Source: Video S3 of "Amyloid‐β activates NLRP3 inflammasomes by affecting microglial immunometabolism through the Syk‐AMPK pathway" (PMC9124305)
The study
The authors culture primary microglia from newborn ICR mice, prime them with LPS (10 ng/ml, 3 h), add amyloid-β42 (Aβ42, 4 µM), and test what the kinase Syk and its inhibitor Bay 61-3606 do to mitochondria and to inflammatory signalling.

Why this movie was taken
It is one of three live recordings comparing vehicle-treated, LPS/Aβ42-treated and Bay-pretreated LPS/Aβ42-treated microglia. The file has no descriptive caption and no treatment label; from the video order it may be the Bay-pretreated condition, but this is unsure. Green is MitoTracker (500 nM, loaded for 1 h before Aβ42), which labels mitochondria. Single panel, fluorescence only. The methods state one snap every 3 min for 5 h, from 2 to 7 h after Aβ42 addition; the 100 frames fit this. No clock is printed. Scale bar 20 µm.

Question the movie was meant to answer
Does the shape or arrangement of the mitochondria in these microglia change during the recording, and if so, how and when?

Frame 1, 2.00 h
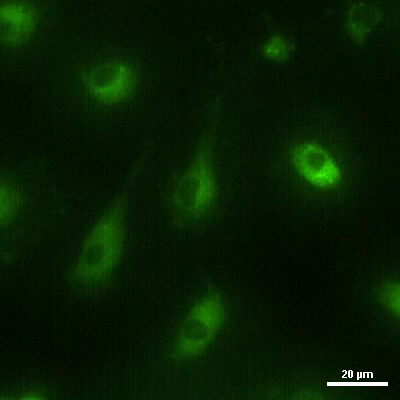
Microglia, the brain's resident macrophages, keep their mitochondria in a network that fuses through mitofusins and OPA1, divides through the GTPase Drp1, and travels along microtubules. In other work, inflammatory activation often shifts this balance toward fission, and damaged mitochondria can release ROS and DNA that help trigger the NLRP3 inflammasome. Syk acts downstream of several receptors that can sense Aβ, so the experiment asks whether it links Aβ42 to mitochondrial remodelling; whether these cells received the Syk inhibitor Bay is uncertain.

Two hours into the presumed treatment, the cells hold their mitochondria mainly around the nucleus: MitoTracker fills the cytoplasm and leaves the nucleus as a dark oval. In several cells the mitochondria are massed on one side of it, probably near the microtubule-organizing centre. Two cells are polarised, with mitochondrial signal tapering into a process; others are compact and oval or rounded, so the population is mixed. The brightest cell has a dense mitochondrial mass beside its nucleus, which could mean greater dye uptake, higher membrane potential at loading or simply a thicker cell body. Individual mitochondria blur together in this widefield view, so the frame establishes perinuclear arrangement but cannot separate a fused network from closely packed fragments.

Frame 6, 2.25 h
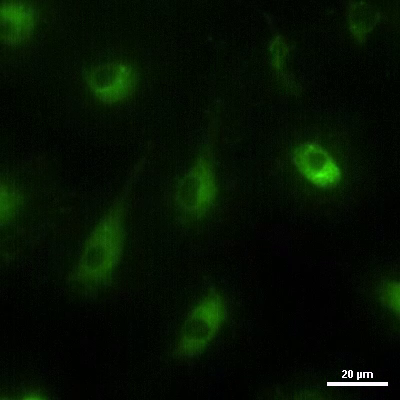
One small microglial cell abruptly changes shape while its neighbours stay still. It remains compact until 2.15 h, when it puts out a short, faint bulge on one side. Between 2.20 and 2.25 h it stretches in a different direction, toward the brightest cell, extending roughly 10 µm in a single 3-minute step. Microglia are motile, and actin-driven protrusion with cell-body contraction probably powers this. MitoTracker signal enters the extension, so mitochondria go with it, either carried by the moving cytoplasm or hauled along microtubules. The cell dims as it lengthens, most simply because the same mitochondria now lie in a thinner, longer body; loss of membrane potential is not needed to explain it.

In the other cells the mitochondria keep their arrangement around the nucleus, including the one-sided mass in the brightest cell. This redistribution therefore looks like one cell's motility, not a population-wide shift toward fission, and individual mitochondria remain too blurred to judge fragmentation.

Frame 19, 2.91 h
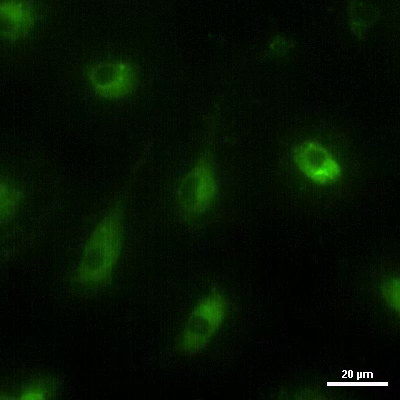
The small microglial cell abruptly loses its extension and most of its MitoTracker signal together. It is compact again by 2.30 h, a single 3-minute step after its greatest length, and stays roughly 7 µm across near its original position to 2.91 h. Retraction this fast could be actomyosin contraction after a failed protrusion. Yet the cell regains its earlier outline without its earlier brightness: by 2.30 h only about a third of its 2.20 h signal remains, and it fades slowly from there. Simple spreading therefore cannot explain the dimming. The mitochondria may have lost dye or membrane potential in a sudden injury, the cell may have shifted out of focus, or the extended part may have been a mitochondria-rich fragment or overlying cell that detached; these frames cannot choose.

The other cells fade modestly, consistent with bleaching, although the small cell's neighbour at the field's edge loses about a third of its signal. Elsewhere the mitochondria keep the same layout: the one-sided mass persists in the brightest cell, and the two polarised cells retain their tapering processes. Almost an hour into recording, there is no visible population-wide rearrangement, though fission below this resolution cannot be excluded.

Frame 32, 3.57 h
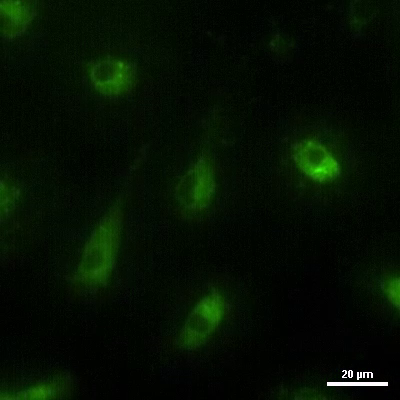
The mitochondria of most microglia hold a stable arrangement through this interval, now more than 1.5 h into recording. The brightest cell keeps its dense mass on the same side of the nucleus, and the nuclei remain clearly outlined. The left polarised cell begins a slow exception: the peak of its mitochondrial signal has moved 3–4 µm from the process side toward the cell's blunt base since 2.25 h, and its body brightens slightly while its process dims. Transport along microtubules or gradual withdrawal of cytoplasm from the process could do this. Elsewhere, fusion, fission and transport could maintain the layout while individual mitochondria move, but this resolution cannot show that turnover.

The small microglial cell stays compact and makes no new protrusion, and its MitoTracker signal fades further. The cell at the lower left edge puts out a rounded, mitochondria-containing lobe, visible by about 3.1 h, and lengthens a few micrometres, more than field drift explains; spreading or migration is likely. The cell at the right edge brightens by about a fifth, so fading is not uniform; a focus change or gathering of its cell body could explain this.

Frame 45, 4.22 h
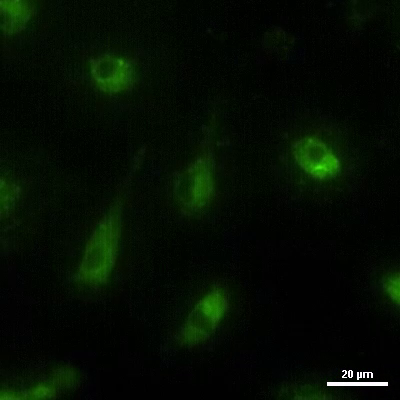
Most microglia still hold their mitochondria in the same perinuclear layout more than 2 h into recording; the brightest cell keeps its one-sided mass, and both polarised cells keep weakening signal in their processes. The oval cell below them continues a gradual change: its mitochondrial signal becomes more lopsided, staying dense at the pole nearer the brightest cell while the opposite pole dims slightly. Microtubule transport toward one side of the nucleus could do this, but so could a tilt or thinning of the cell body.

The lower-left edge cell continues to lengthen, and its mitochondria-containing lobe fills out at the inner end beyond what drift explains, supporting spreading or migration that carries mitochondria along.

The small cell loses its brighter centre and by about 4.1 h is a broader, faint, diffuse patch. Its nearest neighbour, the ring-shaped cell close to the field's edge, also fades strongly, whereas more distant cells fade far less. Uniform bleaching alone is therefore unlikely; dye or membrane-potential loss in both cells, flattening, or local defocus remain possible. None of this shows population-wide fission.

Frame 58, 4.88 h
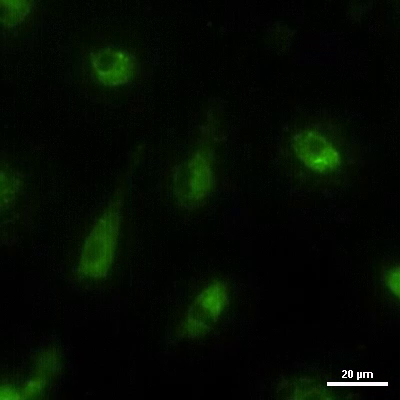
The microglial cell at the lower left edge turns its front. Its mitochondria-containing lobe still points mainly along the cell's long axis at 4.2 h, then swings from about 4.3 h toward the nearby polarised cell, leaving the body bent by 4.88 h. The lobe's tip moves about 4 µm more than the field's drift explains, which strengthens the case for active motility. A new direction of actin protrusion, with adhesions released on the old side, probably steers the lobe, and mitochondria travel within it.

In the oval cell, the dense mitochondrial mass still occupies one pole, separated by the dark nucleus from a smaller, dimmer group at the other. The asymmetry seen earlier has therefore lasted at least 40 minutes, making a passing focus change less likely.

The left polarised cell keeps shifting its mitochondria from the process side of the nucleus toward its base, and the base becomes almost as bright. The round cell near the upper left looks slightly grainier. The brightest cell keeps its one-sided mass, slightly dimmer. The small cell remains a faint patch. Almost 3 h into recording, mitochondrial position changes cell by cell, with no resolvable shared shift toward fragmentation.

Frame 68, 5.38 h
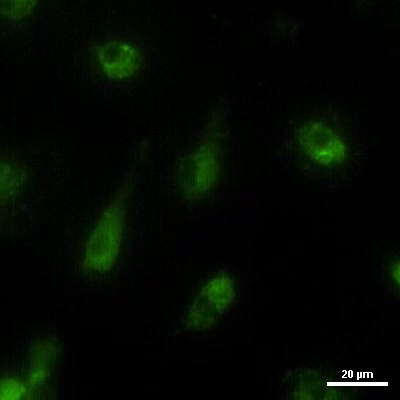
The oval cell loosens its dense mitochondrial mass within its own pole. The mass is compact until about 4.98 h, then over roughly 10 minutes becomes a mottled cluster with dim gaps, which persists to 5.38 h. Its bright area grows by about a quarter and its peak falls while the pole's total signal is conserved, so the mitochondria probably spread locally as the pole flattens or rounds out; the far pole gains nothing. The gaps could be vesicles or phagosomes excluding mitochondria; fission could also contribute, but single organelles are not resolved. The round upper-left and left-edge cells become grainier too, so a slow focus change or a weak shared response cannot be excluded, although the polarised cells stay smooth.

The left polarised cell completes a different redistribution: its brightest mitochondrial signal now lies at the base, on the opposite side of the nucleus from the process, where it was not at 4.88 h. Transport along microtubules or slow withdrawal toward the base could produce this.

In the lower-left cell, the lobe keeps swinging, now nearly upright, while the edge body rounds and the link between them narrows, fitting continued motility. The brightest cell keeps its layout.

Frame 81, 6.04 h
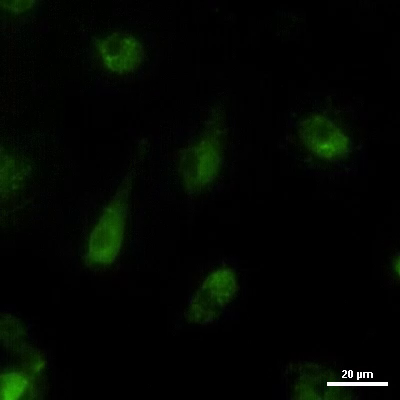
The lower-left microglial cell repeatedly extends and retracts its mitochondria-containing lobe, the most vigorous motility yet. Between 5.48 and 5.54 h, one 3-minute step, the lobe reaches out about 15 µm, away from the edge body, leaving only a thin link. At 5.54–5.59 h it is thin, sharp and fan-like, probably flattened on the dish; by 5.64 h it has withdrawn into a blurred knob, and by 5.74 h it has rounded against the body. From 5.89 h a fainter lobe points the opposite way, along the field's edge. This suggests exploratory actin protrusion followed by actomyosin retraction, rather than the steady steering I inferred earlier. MitoTracker signal travels with the lobe, probably carried in its cytoplasm. Two touching cells remain possible, since the link is thin and the body is cut off by the edge.

The oval cell keeps its loosened, mottled mitochondria, so that rearrangement has lasted almost an hour. The round upper-left cell becomes coarser and clumped, and the left-edge cell broader and grainier; fragmentation, flattening or focus could each contribute. The left polarised cell keeps its mitochondria massed at the base and hardly fades. The brightest cell keeps its one-sided mass, dimmer, with a less distinct nucleus. There is still no demonstrated shared conversion to fragments.

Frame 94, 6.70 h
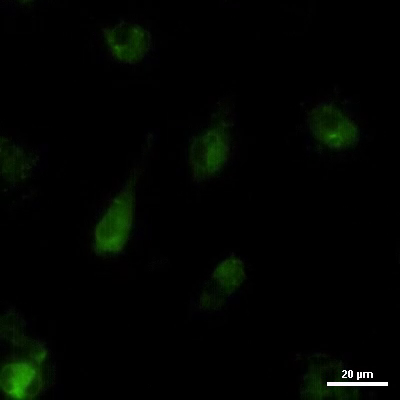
The oval microglial cell keeps its mitochondria in the same polar cap while the whole cell loses signal. Both poles dim, steadily and most clearly after about 6.24 h; by 6.70 h the far pole is only a faint patch beyond the dark middle, and the cap has itself lost well over a third of its brightness. The cap gains nothing as the far pole fades, so mitochondria have not visibly gathered there; thinning, dye or membrane-potential loss and bleaching fit better.

The central polarised cell develops a round dark compartment about 2–3 µm across, rimmed by mitochondrial signal, at the process end of its mitochondrial mass. It becomes distinct at about 6.3 h and remains visible to 6.70 h. A swelling vacuole or phagosome pushing mitochondria aside would look like this, though a focus change could have revealed one already there.

The lower-left cell becomes calmer, its faint lobe still lying along the field's edge. More of the edge body now shows: a round cell with a thin complete rim and a dense mitochondrial mass between darker areas, one perhaps the nucleus. The lobe and its bright spot lie outside this rim, which favours two touching cells.

The left polarised cell keeps its base bright while most other cells fade markedly, so signal loss is not uniform bleaching. No shared shift toward fragmentation is resolved.

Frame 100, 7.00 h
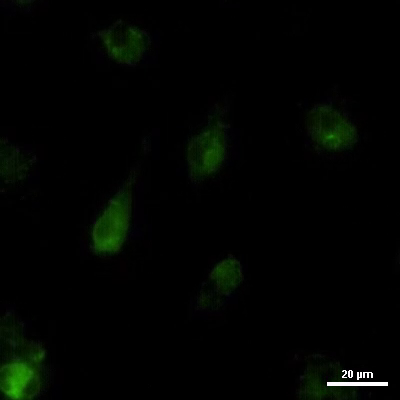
The microglia end the recording with their mitochondrial layouts essentially unchanged over these last 18 minutes. The oval cell keeps its mitochondria capped at one pole, with only a faint patch beyond the dark middle. The left polarised cell keeps its mitochondria massed at its base, with little left in the process. The central polarised cell's dark round compartment is less distinct by 7.00 h. The initially brightest cell is now diffuse, apart from a compact bright spot beside a poorly outlined nucleus. The lower-left lobe neither extends nor retracts, so its vigorous motility has paused. Slight further dimming fits bleaching of dye loaded before Aβ42.

Over the full 5 h, the movie shows no resolvable shared conversion from network to fragments. Mitochondria instead rearranged in individual cells: a brief extension and abrupt signal loss in the small cell at about 2.2–2.3 h, a slow shift to the base in the left polarised cell, local loosening of the oval cell's cap from about 5.0 h, and lobe extension and retraction at 5.5–6.0 h. Several cells also became grainier after about 5 h. This would be compatible with Syk inhibition limiting fission, but it cannot identify the treatment. Fragmentation before 2 h, or below this resolution, remains possible.

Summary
Microglia fuse, divide and transport mitochondria along microtubules, and inflammatory activation can favour fission: LPS-treated BV-2 microglia lose mitofusins and gain phosphorylated Drp1 (PMC12197662). Here MitoTracker shows mostly perinuclear mitochondria, often massed on one side of the nucleus, with fainter signal in the processes of two polarised cells. The small cell extended about 10 µm toward the brightest cell at 2.25 h, was compact again by 2.30 h with only about a third of its earlier signal, and was a faint patch by 4.1 h. The left polarised cell moved its mitochondria slowly from the process side of the nucleus to its base, with the peak shifting about 11 µm and the base brightest by about 5.4 h; it kept its brightness while others faded. The oval cell became gradually more lopsided until 4.88 h, then its cap loosened into a broader, mottled cluster at 5.0–5.2 h and stayed at the same pole while both poles faded. The lower-left cell swung, extended and withdrew a mitochondria-containing lobe, most vigorously at 5.5–5.9 h; actin protrusion and actomyosin contraction probably drove this. The round upper-left cell grew grainier from about 4.9 h and clumped by 6.04 h. The central polarised cell showed a dark round compartment from about 6.3 h. The brightest cell's nuclear outline blurred into diffuse signal with a compact bright spot by 7.00 h.

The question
Partly. Mitochondrial arrangement changes in individual cells, but the movie shows no synchronous, population-wide conversion from network to fragments. The clearest redistribution is the shift to the base in the left polarised cell; the oval cell's loosening at about 5.0 h is the fastest. Grainier signal after about 5 h in the round, oval and left-edge cells could reflect fragmentation, clustering or flattening. A slow focus change is a serious alternative, since most cell outlines sharpen while the brightest cell blurs. Individual mitochondria are unresolved, so their shape cannot be judged reliably. In the paper's two companion recordings, also unlabelled, one (S1, perhaps vehicle) keeps smooth perinuclear mitochondria, although one cell rounds up. The other (S2, perhaps LPS/Aβ42) shows bright puncta from its first frame and, in one cell, large dark vacuoles ringed by MitoTracker before 3 h. The present cells look milder than S2, but with single, unlabelled fields nothing can be attributed to Aβ42 or Syk inhibition.

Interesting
1. The small cell loses about two thirds of its MitoTracker signal within 6 minutes, at the moment its extension appears and vanishes, and its neighbour fades steadily until 4.88 h. Depolarisation, injury or detachment of a mitochondria-rich part could explain this. Confidence is high for the abrupt loss, low for cause, since defocus remains possible. Z-stacks with TMRM, a potential-independent mitochondrial tag, a membrane label and a viability dye would separate these.

2. The lower-left lobe extends about 15 µm in one 3-minute step, flattens, and withdraws within about 6 minutes, carrying mitochondria. This could be exploratory motility that supplies local ATP. Confidence is high for the movement, low for its function; late frames favour a second cell touching the edge cell. Membrane and actin labels, an ATP sensor and myosin inhibition would test it.

3. The left polarised cell moves its mitochondria past the nucleus to its base over about 3 h while its process empties. Microtubule transport or withdrawal of the process could do this. Confidence is high for redistribution, low for mechanism. Confocal imaging with tubulin and membrane labels, plus brief nocodazole treatment, would help; lysosome and labelled-Aβ markers would test whether the central cell's dark compartment is a phagosome.

